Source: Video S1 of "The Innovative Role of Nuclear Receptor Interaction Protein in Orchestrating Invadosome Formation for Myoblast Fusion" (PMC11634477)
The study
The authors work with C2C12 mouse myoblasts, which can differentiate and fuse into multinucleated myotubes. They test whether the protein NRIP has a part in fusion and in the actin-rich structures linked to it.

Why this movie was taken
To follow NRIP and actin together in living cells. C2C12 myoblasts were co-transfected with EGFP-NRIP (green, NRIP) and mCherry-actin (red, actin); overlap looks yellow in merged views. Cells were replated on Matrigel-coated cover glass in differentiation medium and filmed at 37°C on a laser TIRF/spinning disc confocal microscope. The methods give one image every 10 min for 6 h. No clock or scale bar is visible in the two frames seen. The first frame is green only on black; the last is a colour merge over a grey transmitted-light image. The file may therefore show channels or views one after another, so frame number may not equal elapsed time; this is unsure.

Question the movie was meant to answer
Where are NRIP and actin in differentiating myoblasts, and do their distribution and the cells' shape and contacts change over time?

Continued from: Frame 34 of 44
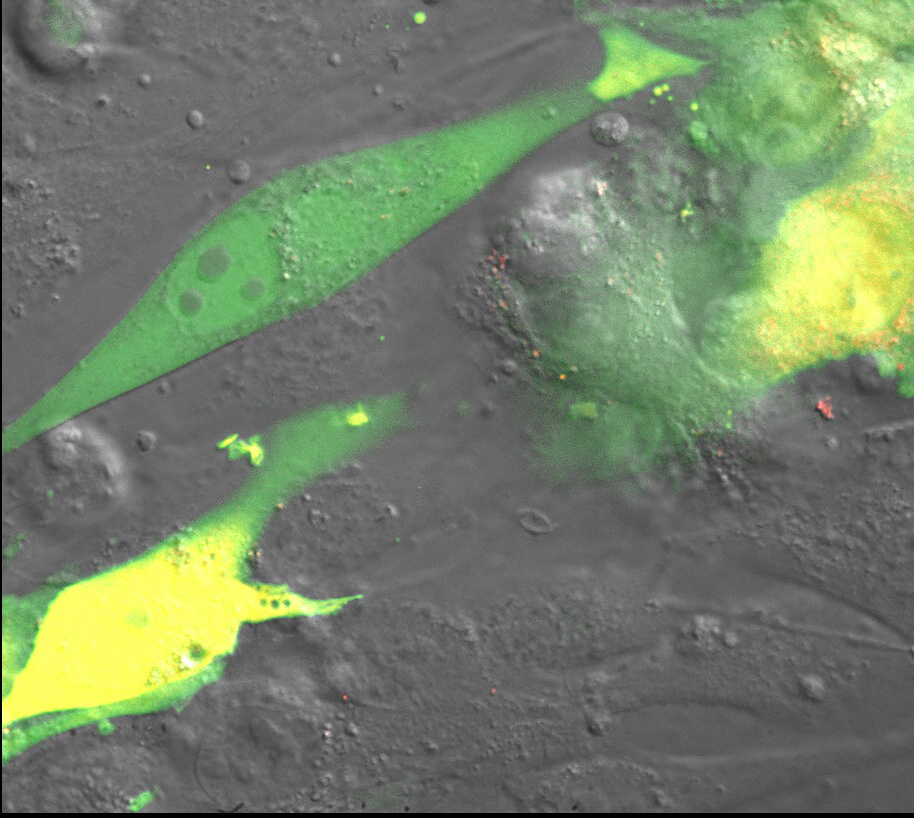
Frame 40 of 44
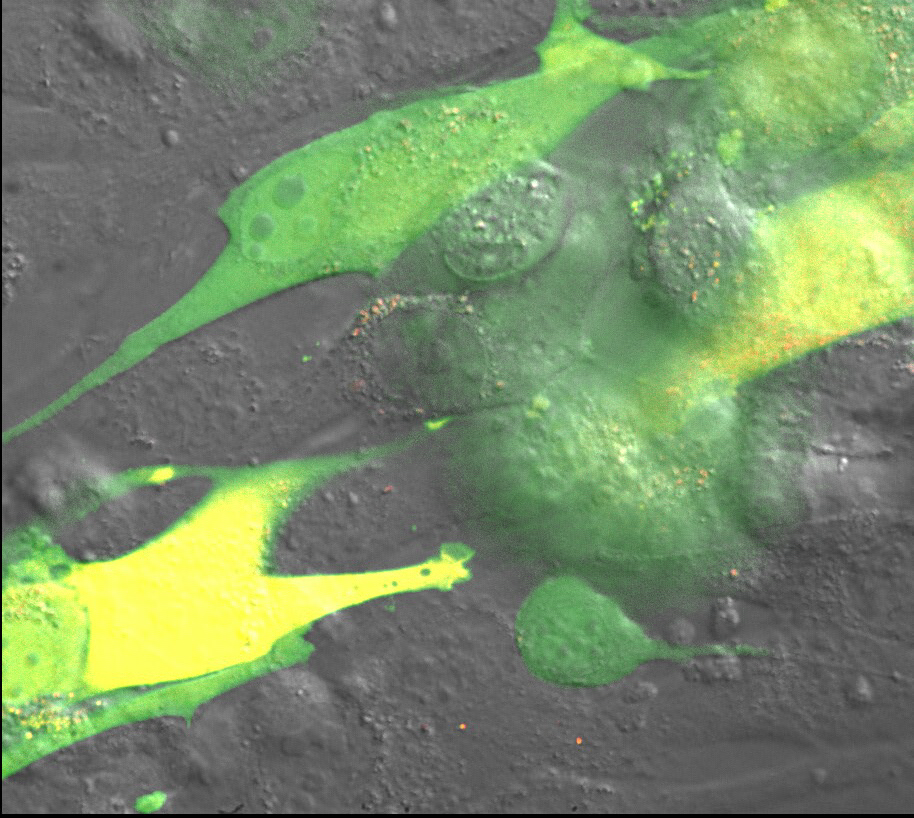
The myoblasts adhere and crawl past one another over about an hour at the stated interval, and NRIP and actin advance together without marking a fusion site. The brightest cell pushes its protrusion forward, fastest between frames 38 and 39, to a ruffled tip that carries both proteins. The tip's thin edge shows NRIP alone, probably because its weak actin falls below the display range: where the tip is bright enough to compare, it holds at least as much actin for its NRIP as the cell body does. The dimmer neighbour presses flat against its rear, but a thin dark seam and sharp steps in both signals persist, so they have probably adhered, not fused. The fringe below the brightest cell keeps its own seam and pointed ends, supporting a neighbour's process over a thin margin.

A folded, ring-dotted patch beside its side arm carries both proteins, then draws out into a thin strand by frame 40. Ruffles or macropinocytic cups would fit; a podosome-like invasive structure is also possible, though extra membrane or thickness could raise both signals.

The spindle cell thins its tail and widens, its single nucleus moving forward. The small NRIP-labelled cell rounds and extends a thin tail, still apart from the advancing tip.

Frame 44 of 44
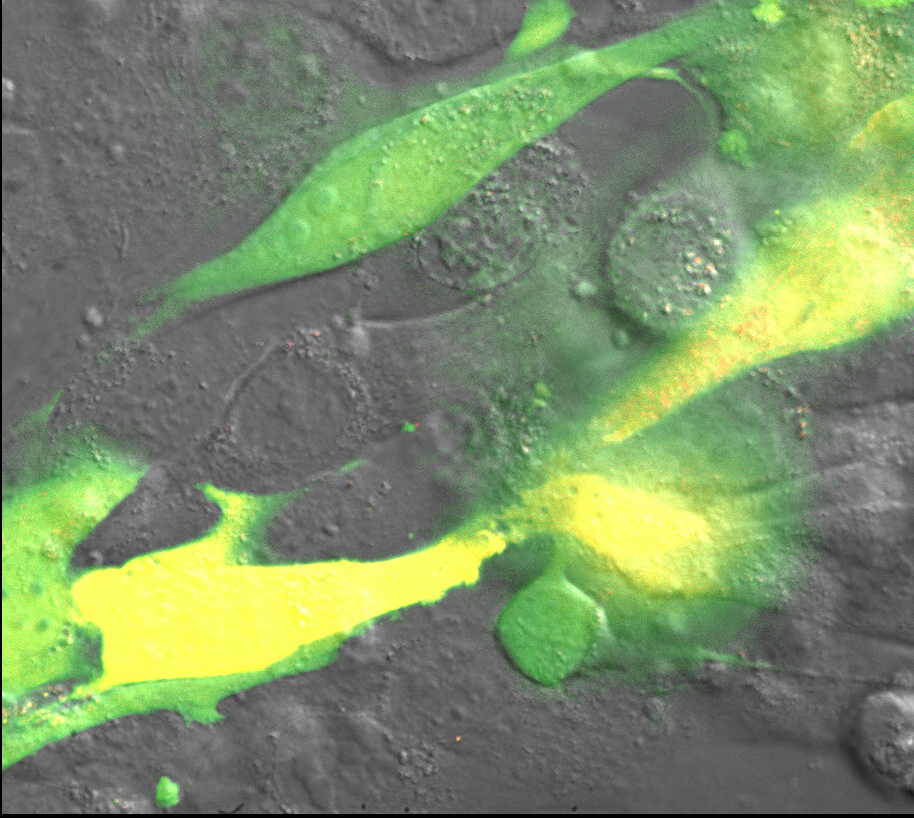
The brightest myoblast and the newcomer reach each other with NRIP and actin both abundant on each side, but the movie ends at contact, not proven fusion. The newcomer's signal in both channels rises from frame 41, before they touch, and sharpens into a bright body by frame 44, so it is probably settling into focus rather than receiving cytoplasm. Its thin, vacuole-dotted lobe meets or overlaps the ragged tip, where a step in brightness persists. Knobs and a curled rim at that tip carry both proteins, so neither marks the contact alone; a small opening could still be hidden where the cells overlap.

The brightest cell's side arm loses its link to the dimmer neighbour between frames 41 and 42, together with its long extension toward the spread cells, then shortens to a stub. That neighbour spreads and partly peels from its rear, so their adhesion was reversible. The small NRIP-labelled cell drops its tail and necks toward the newcomer, while the spindle cell narrows and leaves the co-expressing piece behind.

Eleven frames span only about 100 minutes at the stated interval, perhaps too short to catch fusion.

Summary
C2C12 myoblasts elongate, crawl and test contacts before fusing into myotubes. In other work, branched actin drives invasive protrusions that fusion needs alongside the fusogens (PMC12854672). This movie shows one period four times: NRIP (frames 1-11), actin (12-22), transmitted light (23-33) and merge (34-44). Each pass spans about 100 minutes at the stated 10-minute interval, though frames sampled from the full 6 h would lengthen this.

The brightest cell advanced its pointed protrusion among mostly unlabelled neighbours, fastest at about 40-50 minutes. By about 60 minutes the tip was ruffled, the nucleus was following, and a dimmer neighbour pressed against the cell's rear. At about 70-80 minutes its side arm lost its links to that neighbour and toward the spread cells and recoiled, probably under actomyosin tension; the neighbour later partly peeled away. By about 100 minutes its tip met or overlapped a newcomer settling into focus, while a small round cell necked toward the same newcomer. The spindle cell moved its single nucleus forward. No fusion was demonstrated.

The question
The movie answers this partly. NRIP and actin both fill cytoplasm and nucleus, spare nucleoli and vacuoles, and enter the same protrusions (frames 1, 12, 34). Shape and contacts clearly change: protrusions advance (frames 7, 18, 40), the side arm detaches and withdraws (8-9, 19-20, 41-42) and a new contact forms (11, 22, 44). The proteins move with the cells. Both outline knobs and a curled rim at the leading tip, which began forming before contact (10-11, 21-22); in NRIP, which is not saturated there, the rim is no brighter than the shaft, so folded or thicker membrane explains it as well as recruitment. The paper's legend calls this invadosome formation; the tip and the ring-dotted patch beside the side arm are candidates, but nothing here marks invadosomes specifically. Saturated actin could hide filaments in the thick cell body, and overlap does not show binding. Persistent brightness steps favour adhesion or overlap over fusion. With no loss of NRIP tested, its role stays open.

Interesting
1. The brightest cell's nucleus is brighter than its cytoplasm in both mCherry-actin (at least 1.2 times, frame 12, with the nucleus near saturation) and NRIP (1.1 times, frame 1). Nuclear actin can restrain MRTF-SRF transcription (PMC4963197), which supports muscle genes, so this may matter for differentiation. Confidence is low, because the shared pattern could come from overexpression, or from vesicles and organelles taking up space in the cytoplasm. Staining endogenous actin, NRIP and MRTF, with and without NRIP, would test it.

2. Granules carry mCherry with little or no EGFP, including some in an apparently unlabelled rounded cell (frame 44). They may be lysosomes degrading tagged actin, made by that cell or taken up from neighbours. Lysosomes are moderately likely; uptake is a guess, and autofluorescence is possible. Lysosome dye, untransfected controls and mixed single-label cultures would separate these.

3. Two cells converge on the newcomer while an older adhesion loosens (frames 11, 22, 44). Myoblasts may sample partners, or attract them. Reversible contact is well supported; attraction is uncertain. Longer imaging with membrane labels and a cytoplasmic-mixing reporter, compared with random encounter rates, would test both.

